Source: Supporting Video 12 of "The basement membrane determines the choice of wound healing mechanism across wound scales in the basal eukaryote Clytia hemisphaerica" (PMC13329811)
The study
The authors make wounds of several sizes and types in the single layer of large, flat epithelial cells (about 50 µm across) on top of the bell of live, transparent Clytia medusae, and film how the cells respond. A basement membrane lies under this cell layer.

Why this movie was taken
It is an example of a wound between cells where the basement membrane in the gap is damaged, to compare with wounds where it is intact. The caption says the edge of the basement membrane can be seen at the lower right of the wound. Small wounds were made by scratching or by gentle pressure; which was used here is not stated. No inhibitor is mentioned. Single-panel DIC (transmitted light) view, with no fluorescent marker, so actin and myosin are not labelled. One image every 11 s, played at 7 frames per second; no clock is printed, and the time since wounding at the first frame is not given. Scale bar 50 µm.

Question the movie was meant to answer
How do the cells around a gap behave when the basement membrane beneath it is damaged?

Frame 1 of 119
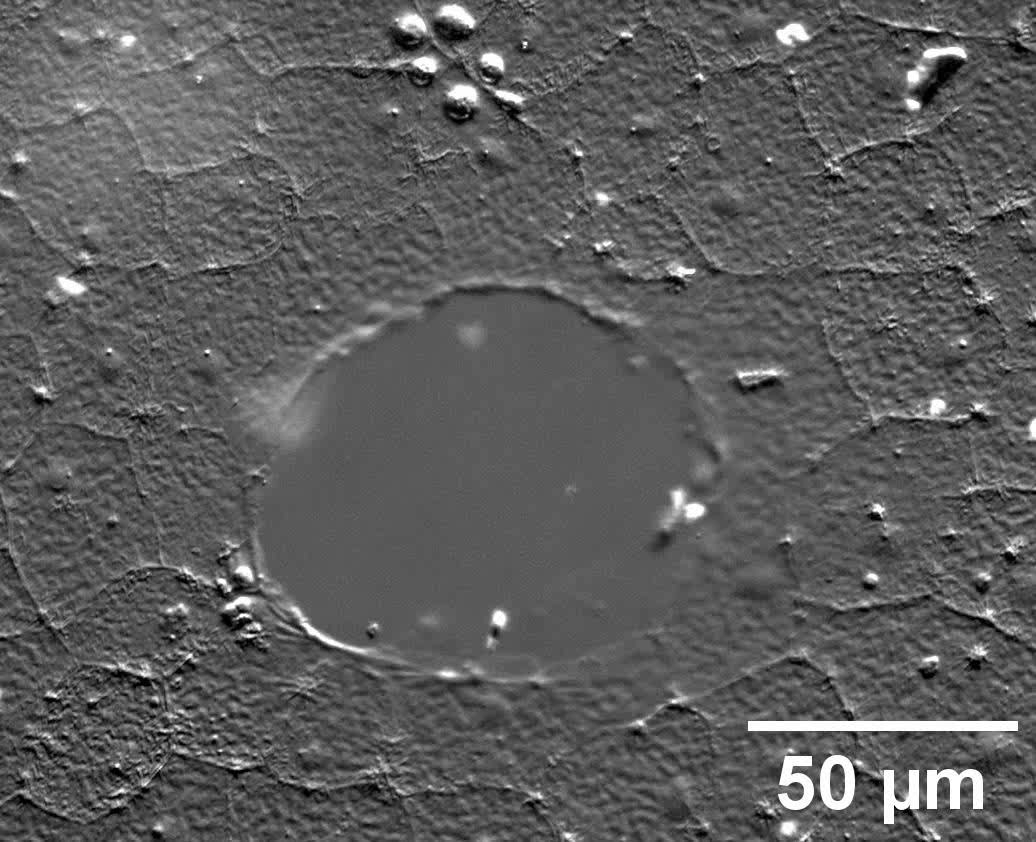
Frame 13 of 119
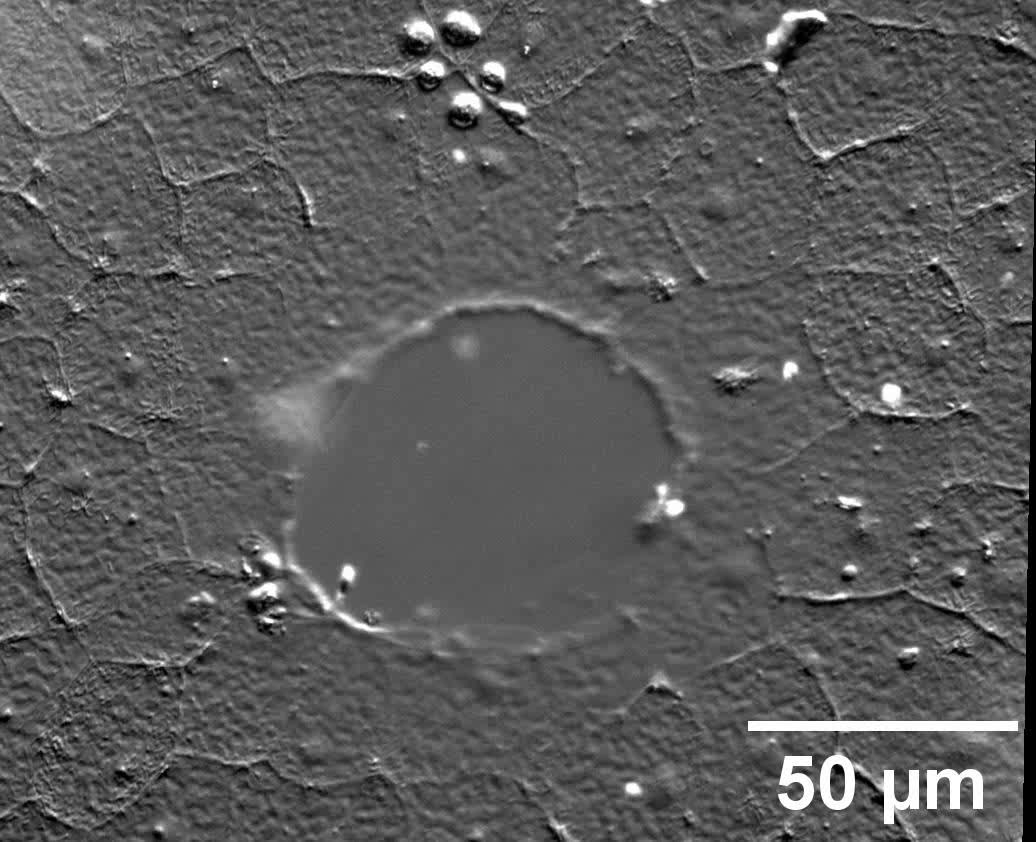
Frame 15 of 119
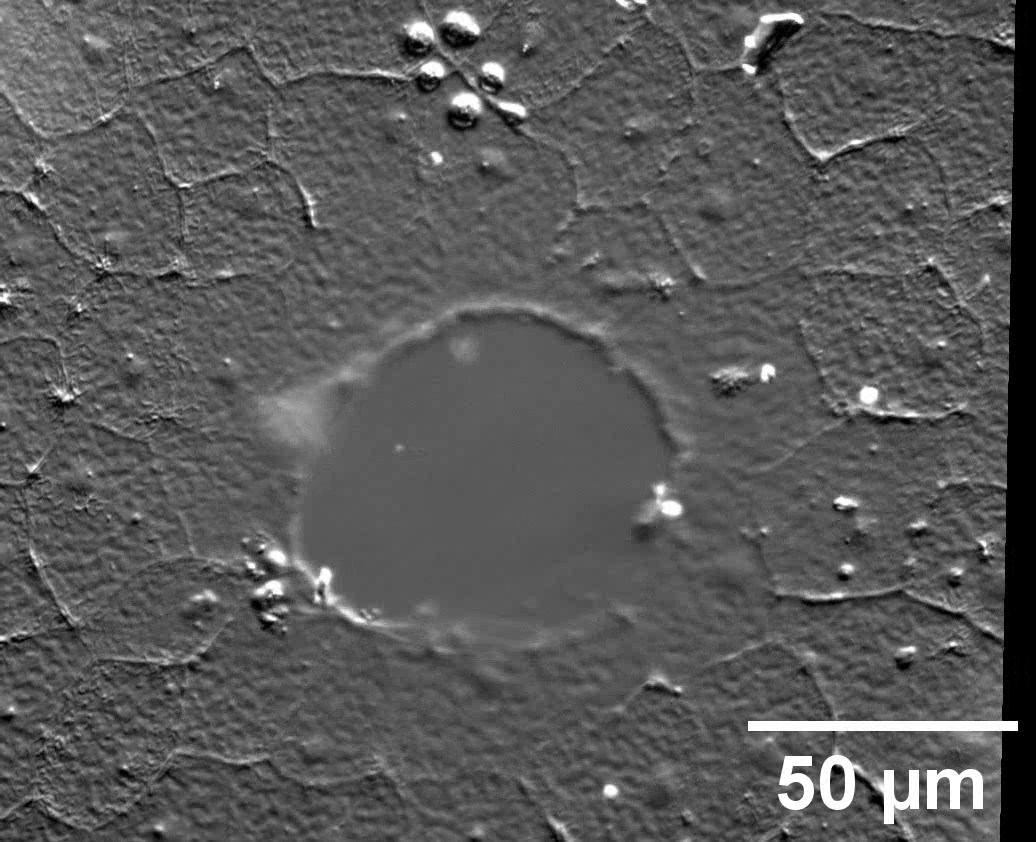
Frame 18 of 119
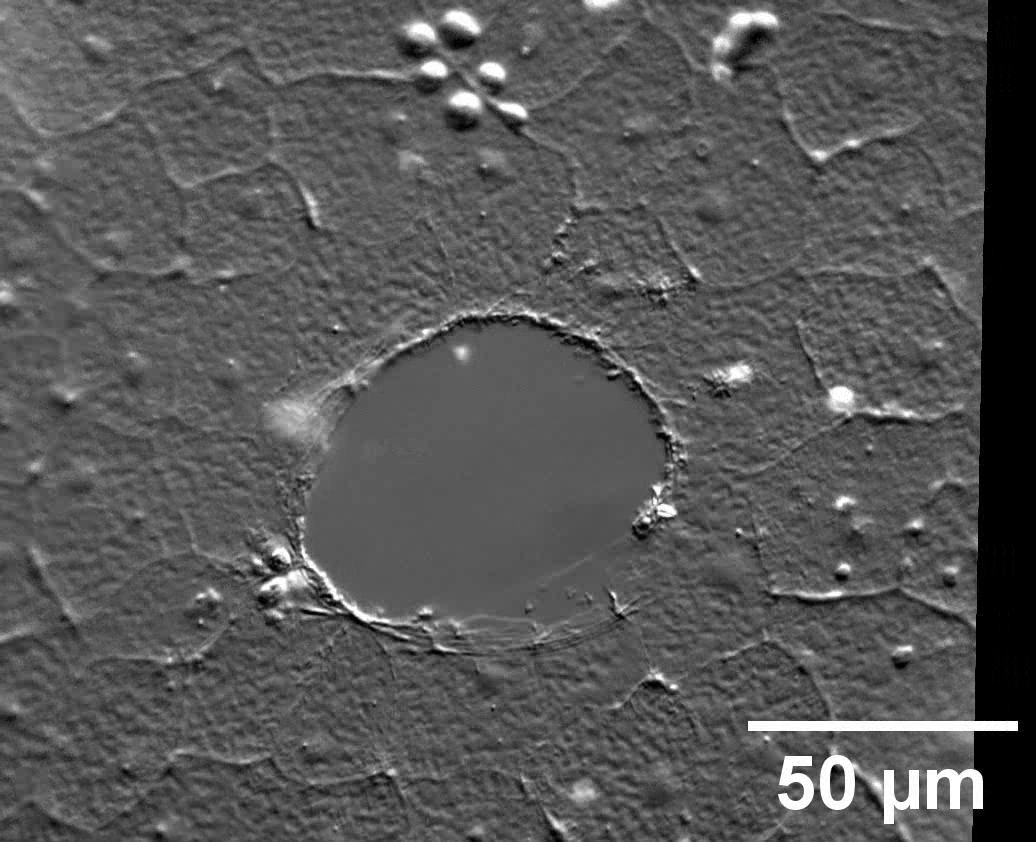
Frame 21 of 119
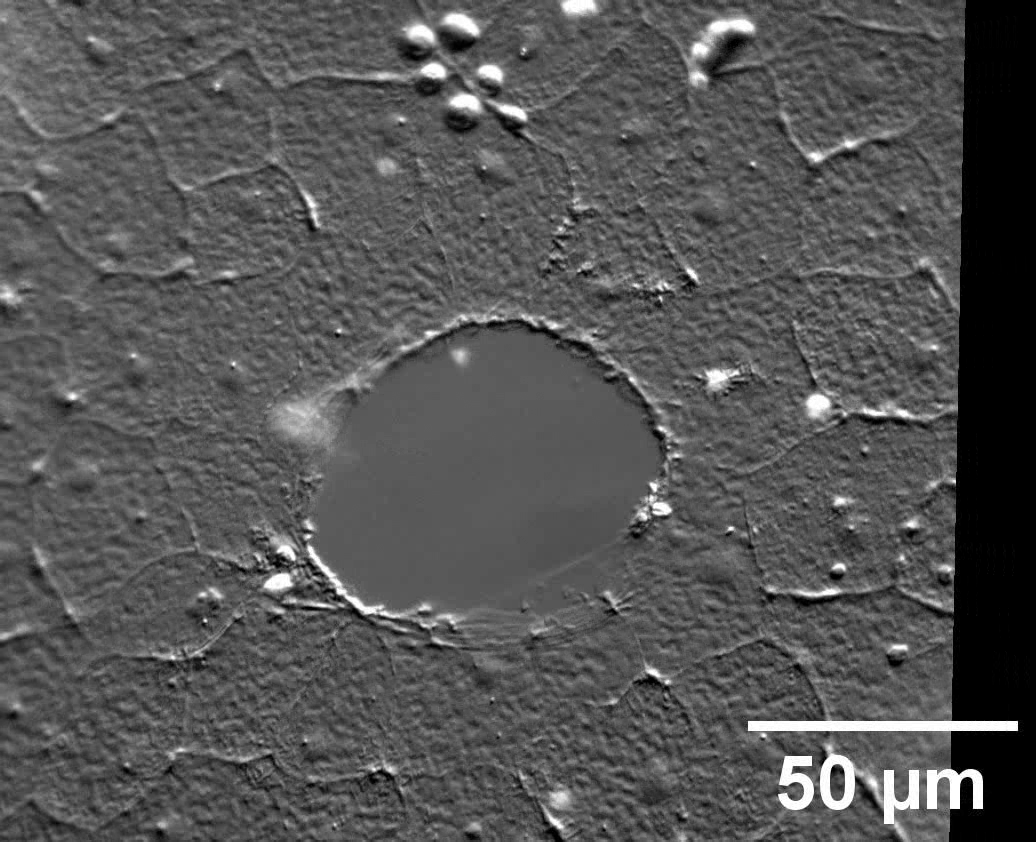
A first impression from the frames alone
Distant junctions shorten and thicken into knots while the thin boundaries between them fade. Frames: early on, distant cells are outlined by thin, nearly continuous ridges. The main junction to the right starts as a thin line of about 20 µm. It is thicker by frames 18-27, a rugged ridge at frame 43, and a shorter, lumpy bar (roughly 17-18 µm) by the end. Other corners become bulbous while the straight boundaries between them grow hard to see. This persists through several focus changes, so focus alone is a weak explanation. Inference: wounding or tissue slackening may make distant cells contract, overlap or fold at their borders, with relief collecting at corners. At frames 74-75 faint parallel contours beside this junction suggest overlap or a small ruffle. A tissue-wide epithelial response would go beyond the marginal purse string. Handling stress or poor health under the coverslip is the main alternative.

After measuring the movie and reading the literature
Cell borders bunch up around a closing wound
While one small wound on a jellyfish bell pulls shut, parts of the cell borders one to two cells back thicken into lumpy ridges as the sheet is squeezed around the hole; this may simply be the sheet bunching as it is drawn inward.

The missing tests come first. No unwounded, mounted animal was among the movies, there is no label or depth, and this is one wound. The cause of the border change is therefore untested.

The change itself is seen. Borders one to two cells behind the rim begin as thin lines and become rugged ridges during the first minutes. Shading contrast rises at 9 of 9 tracked sites before the brightness change at frame 43/44, and at 7 of 9 after dividing by local texture. Some sites go against it: two do not rise clearly once normalised, bright area falls at one and is flat at another, and K, F and G fall back after the brightness step. By eye the main ridges persist across later refocusings.

The wording needs narrowing. Only 2 of 4 measured borders shorten; two keep their length. The cells are not remote: they start about 30-50 um from the rim, and the field ends soon after. Fading of thin borders was not measured.

Dense tracking gives a simple mechanical picture. On both sides tissue narrows around the wound, about 22% right and 17% left, while length towards the wound changes little (-3% and +7%). I first read hand landmarks as shrinkage in both directions and argued that a drawstring could not do it; denser data do not support that. Being drawn inward is enough to squeeze the sheet around the hole, and surplus surface may then gather at borders and corners. That is an inference: height was not imaged, and it does not explain which borders are chosen. S9, which also closes and contracts, shows no ridge trend, though its tracking fit is poor.

An active response remains possible. In the same species, small wounds cause ATP-dependent actin accumulation at edges of cells 3-4 cells back by 10 minutes (PMC10620158). The source paper's Fig 5A shows these knots without discussing them, and its own submarginal actin data concern large wounds. What is left as new is modest: a live record, in one animal, of border thickening and circumferential squeezing behind the rim.

Frames 43 and 44 probably bracket an unrecorded interval, since the measured gap drops by about a third in one step; timings across it should not be trusted. Filming a mounted unwounded medusa, and z-stacks with membrane and actin labels with and without apyrase or blebbistatin, would separate passive bunching from active contraction and handling stress.

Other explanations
1. Active actomyosin build-up or contraction at submarginal borders (about 20%; can coexist). For: F-actin rises at cell edges 3-4 cells from small Clytia wounds by 10 min, reduced by apyrase (PMC10620158); shortening is selective. Against: no label here; knots begin within minutes; in the source paper's large wounds submarginal relocalization is not significant at 15 min; circumferential squeezing needs no distant contraction.
2. Mounting stress, poor health or bell recoil (about 12%). For: hatching across right-hand borders at frames 1-10 later disappears, as if stretch relaxed; the torn membrane edge and a blurred bed spot move inward about 5-6 um (edge read by eye, spot depth unknown, a second bed track failed). Against: movement converges on the wound, but registration may contribute. Untested without an unwounded control.
3. Focus, brightness or registration artefact for the whole effect (about 3%). For: focus and scaling steps, non-rising sites F and D/D2 after normalising. Against: 7 of 9 normalised sites rise before the brightness step, and ridges persist by eye across later refocusings.
4. Closed micro-wounds leaving knots (below 5%). The source paper describes such knots, but no gaps are seen on these borders at frame 1.

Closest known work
Nearest: PMC10620158 (opened, keyword passages). Same species, small wounds, early response at borders of non-marginal cells: actin at edges 3-4 cells back at 10 min, dependent on extracellular ATP. Differs: fixed phalloidin; no live relief, border length or tissue strain; folded areas avoided. Left as new: live border thickening, selective shortening and about 20% circumferential narrowing one to two cells back, in one wound.
PMC5735930 (opened, keyword passages): puckers and contraction along the closing seam, then relaxation; differs in place.
PMC13329811 (source, opened): purse string; knots visible in Fig 5A, undiscussed.
PMC6291457 (abstract only): amnioserosa junctions shorten with cell area and stay straight; here only 2 of 4 shorten and they become lumpy.
PMC11175506 (abstract only): histoblast junctions fold as the surface shrinks; slow and developmental.

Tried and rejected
Two-axis shrinkage, in my first version: withdrawn. Hand landmarks gave it on the right only; left landmarks gave no radial shortening, and dense tracking gives near-zero radial change to frame 44 on the right. The argument that the purse string could not produce the strain falls with it. The right view narrows before frame 43, so the tracked region shifts with time.
'Interior texture did not rise': withdrawn for F and D/D2, replaced by normalised values.
Tissue-area budget (12,101 -> 12,014 -> 11,339 um2) used ellipse estimates of the gap (1,233 um2 at frame 44) whereas segmentation gives 604, so conservation is not relied on.
Universal shortening and a distant effect: rejected. Focus alone: rejected as the full cause. Fixed-bed test: inconclusive. Trackers that jumped were not used. One broad tracking run returned nothing.

